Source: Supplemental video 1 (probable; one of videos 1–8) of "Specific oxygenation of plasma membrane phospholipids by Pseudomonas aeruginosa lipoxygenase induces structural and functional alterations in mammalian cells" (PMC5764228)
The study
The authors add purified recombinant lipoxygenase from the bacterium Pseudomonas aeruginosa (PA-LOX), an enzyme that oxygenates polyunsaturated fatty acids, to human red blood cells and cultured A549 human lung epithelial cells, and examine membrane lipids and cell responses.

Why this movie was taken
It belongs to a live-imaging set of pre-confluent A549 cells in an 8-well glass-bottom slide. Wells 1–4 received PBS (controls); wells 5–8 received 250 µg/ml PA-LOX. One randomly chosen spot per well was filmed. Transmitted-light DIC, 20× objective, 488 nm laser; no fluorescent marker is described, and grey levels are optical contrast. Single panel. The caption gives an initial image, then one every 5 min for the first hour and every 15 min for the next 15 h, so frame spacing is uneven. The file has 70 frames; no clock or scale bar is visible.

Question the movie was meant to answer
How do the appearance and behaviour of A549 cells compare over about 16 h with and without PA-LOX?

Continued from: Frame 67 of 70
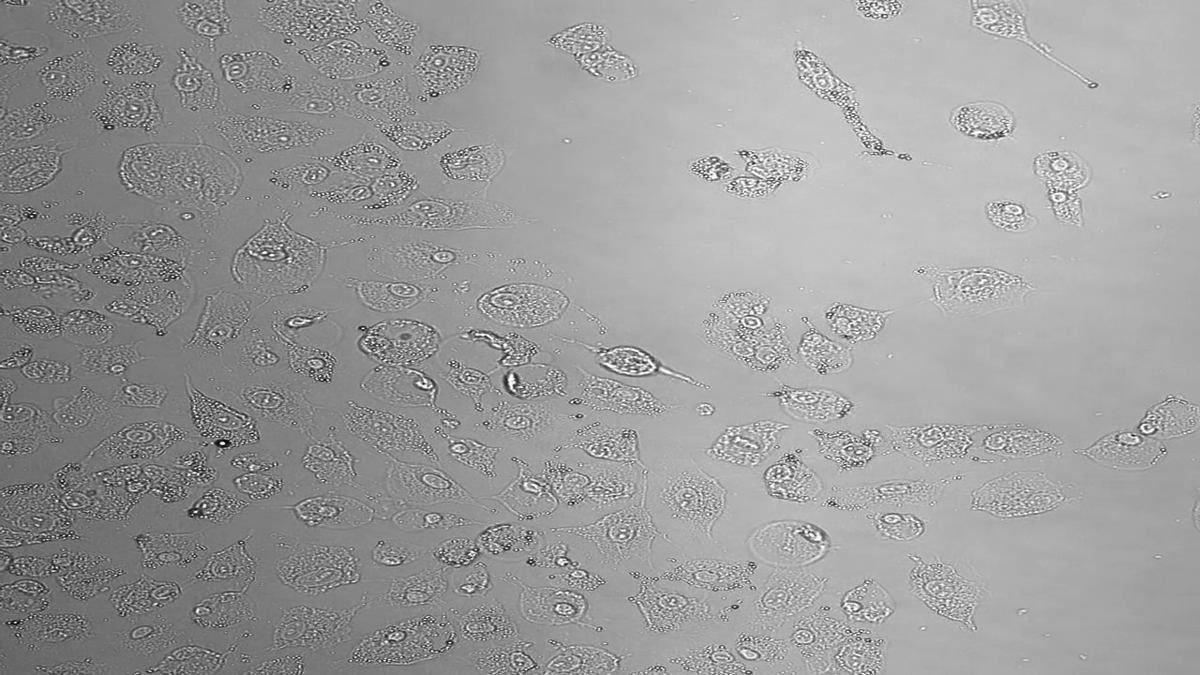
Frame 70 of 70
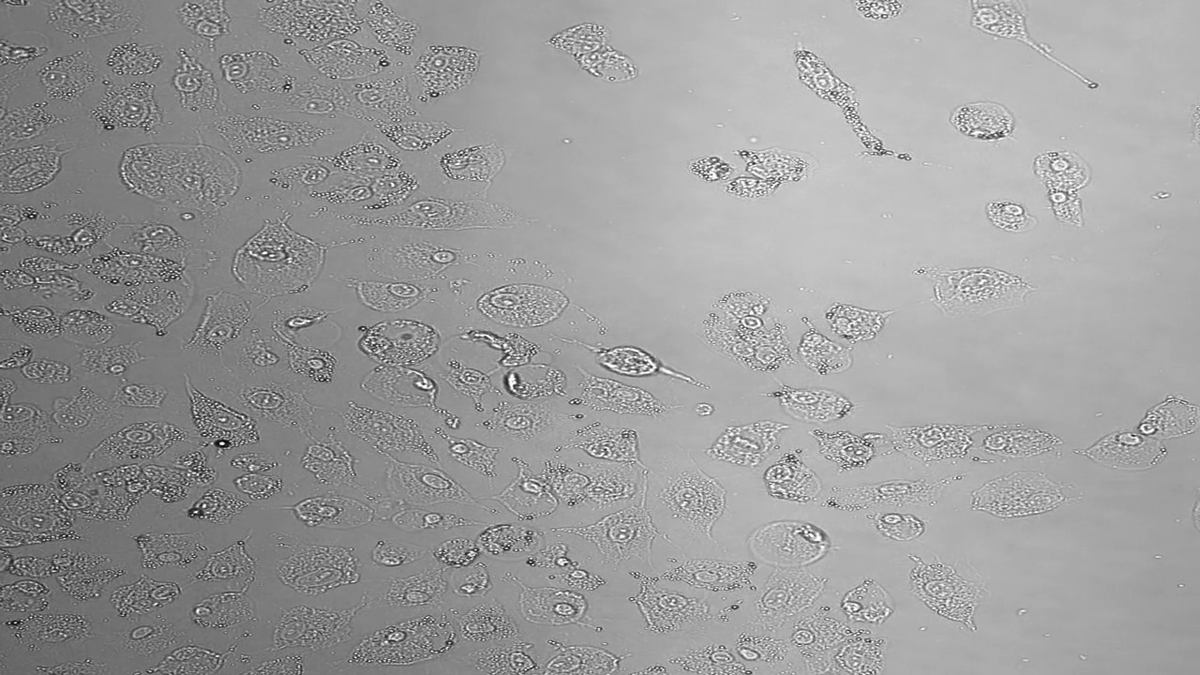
The A549 cells end the recording, at about 15 hours by the stated schedule, almost as they were 45 minutes earlier. Nuclei, most granules, smooth margins and the tethers of the compact cell hold their form, and the chromosome-like bar is still undivided. Only slight relaxation continues, in the crescent beside the old gap and in a loose blob that flattens further, so the forces reshaping these cells have nearly run down.

In healthy culture, A549 cells double in roughly a day, so a field of this size should have produced many divisions over the recording. I saw none, nor any closing of the open glass, whereas cells in all five companion fields I compared migrate to the end and clear divisions occur in two of them. The early bleb merging and retraction therefore probably marked a decline, perhaps already under way at the first image, into lasting arrest or death, with cell remains held by passive adhesions. If this well is a PBS control, its cells make a poor baseline and the other controls should be used instead; if it received PA-LOX, other enzyme wells would have to show the same standstill before the enzyme could be blamed. A viability dye or restored growth conditions would separate death from reversible arrest.

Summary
A549 lung epithelial cells normally crawl, divide and close into a sheet, using actin turnover, adhesion remodelling and membrane traffic. Here they began attached and pre-confluent, many with smooth, granule-free margins that were probably blebs or swollen edges. Times below follow the stated schedule.

From 0 to about 65 min (frames 1–14), nuclei stayed in place while individual margins remodelled. Two touching cells abruptly came to share one outline at about 15 min (frame 4), and another swelled clear, with its contents pressed to one side. By about 3 h (frame 22), many margins had drawn in, leaving angular outlines and strands, and a gap was opening in the dense layer. From then to about 8 h (frame 40), the population became nearly static, although the gap widened and then held, and one tethered cell became narrow and refractile. It lost about a third of its initial area by the end. After about 10 h (frame 49), only slow failures continued: a crescent of cytoplasm eased back into the gap, a cluster parted, and a strand between cells faded and probably parted near frame 58. Little changed up to about 15 h (frame 70).

I saw no division, closure of open glass or widespread detachment. Early retraction therefore probably led into lasting arrest or death, with cell remains still attached.

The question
This movie alone answers the question only partly, since it shows one well. In it, cells lost edge area mainly in the first 3 h (frames 1–22), became nearly motionless by 5–8 h (frames 31–40) and stayed attached to the end (frame 70).

The comparison with companion fields is telling. In five of the seven others, cells migrated and remodelled throughout, and clear divisions were seen in two. By file order three of these are PBS wells and two are PA-LOX wells, so neither treatment regularly causes standstill. Even if the order is wrong, a four-and-four split means at least one active field received the same treatment as this one. The arrest is therefore better explained by something particular to this well than by PA-LOX or by a fault shared by the slide. This field is an unreliable baseline, and the active wells are the ones to compare for subtler enzyme effects.

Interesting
1. Two adjacent cells in the dense layer, separately outlined in frames 1–3, share one envelope from frame 4 and a smooth contour around both nuclei by frame 22, kept to frame 70. This could be fusion of swollen membranes, or one bleb collapsing over its neighbour. Confidence is high for the sudden shared outline, low to moderate for fusion. Differently labelled cytoplasms and a membrane dye would test mixing.

2. The clear, swollen cell keeps its dome, with dense contents at one side, from frame 14 to frame 70. It may be a giant bleb or vacuole whose membrane persists after osmotic forces balance. Confidence is high for persistence, low for mechanism. Propidium iodide, a plasma-membrane dye and fluorescent dextran would test leakage and locate the compartment.

3. A chromosome-like bar stays undivided in a flat cell throughout, whereas dividing cells in companion fields round up and cleave within about half an hour. Arrest in metaphase through general shutdown is possible, as is a folded nucleus. Confidence is high for persistence, low for metaphase. Live DNA and tubulin labels would test this; an ATP or viability reporter would separate spindle arrest from metabolic failure.

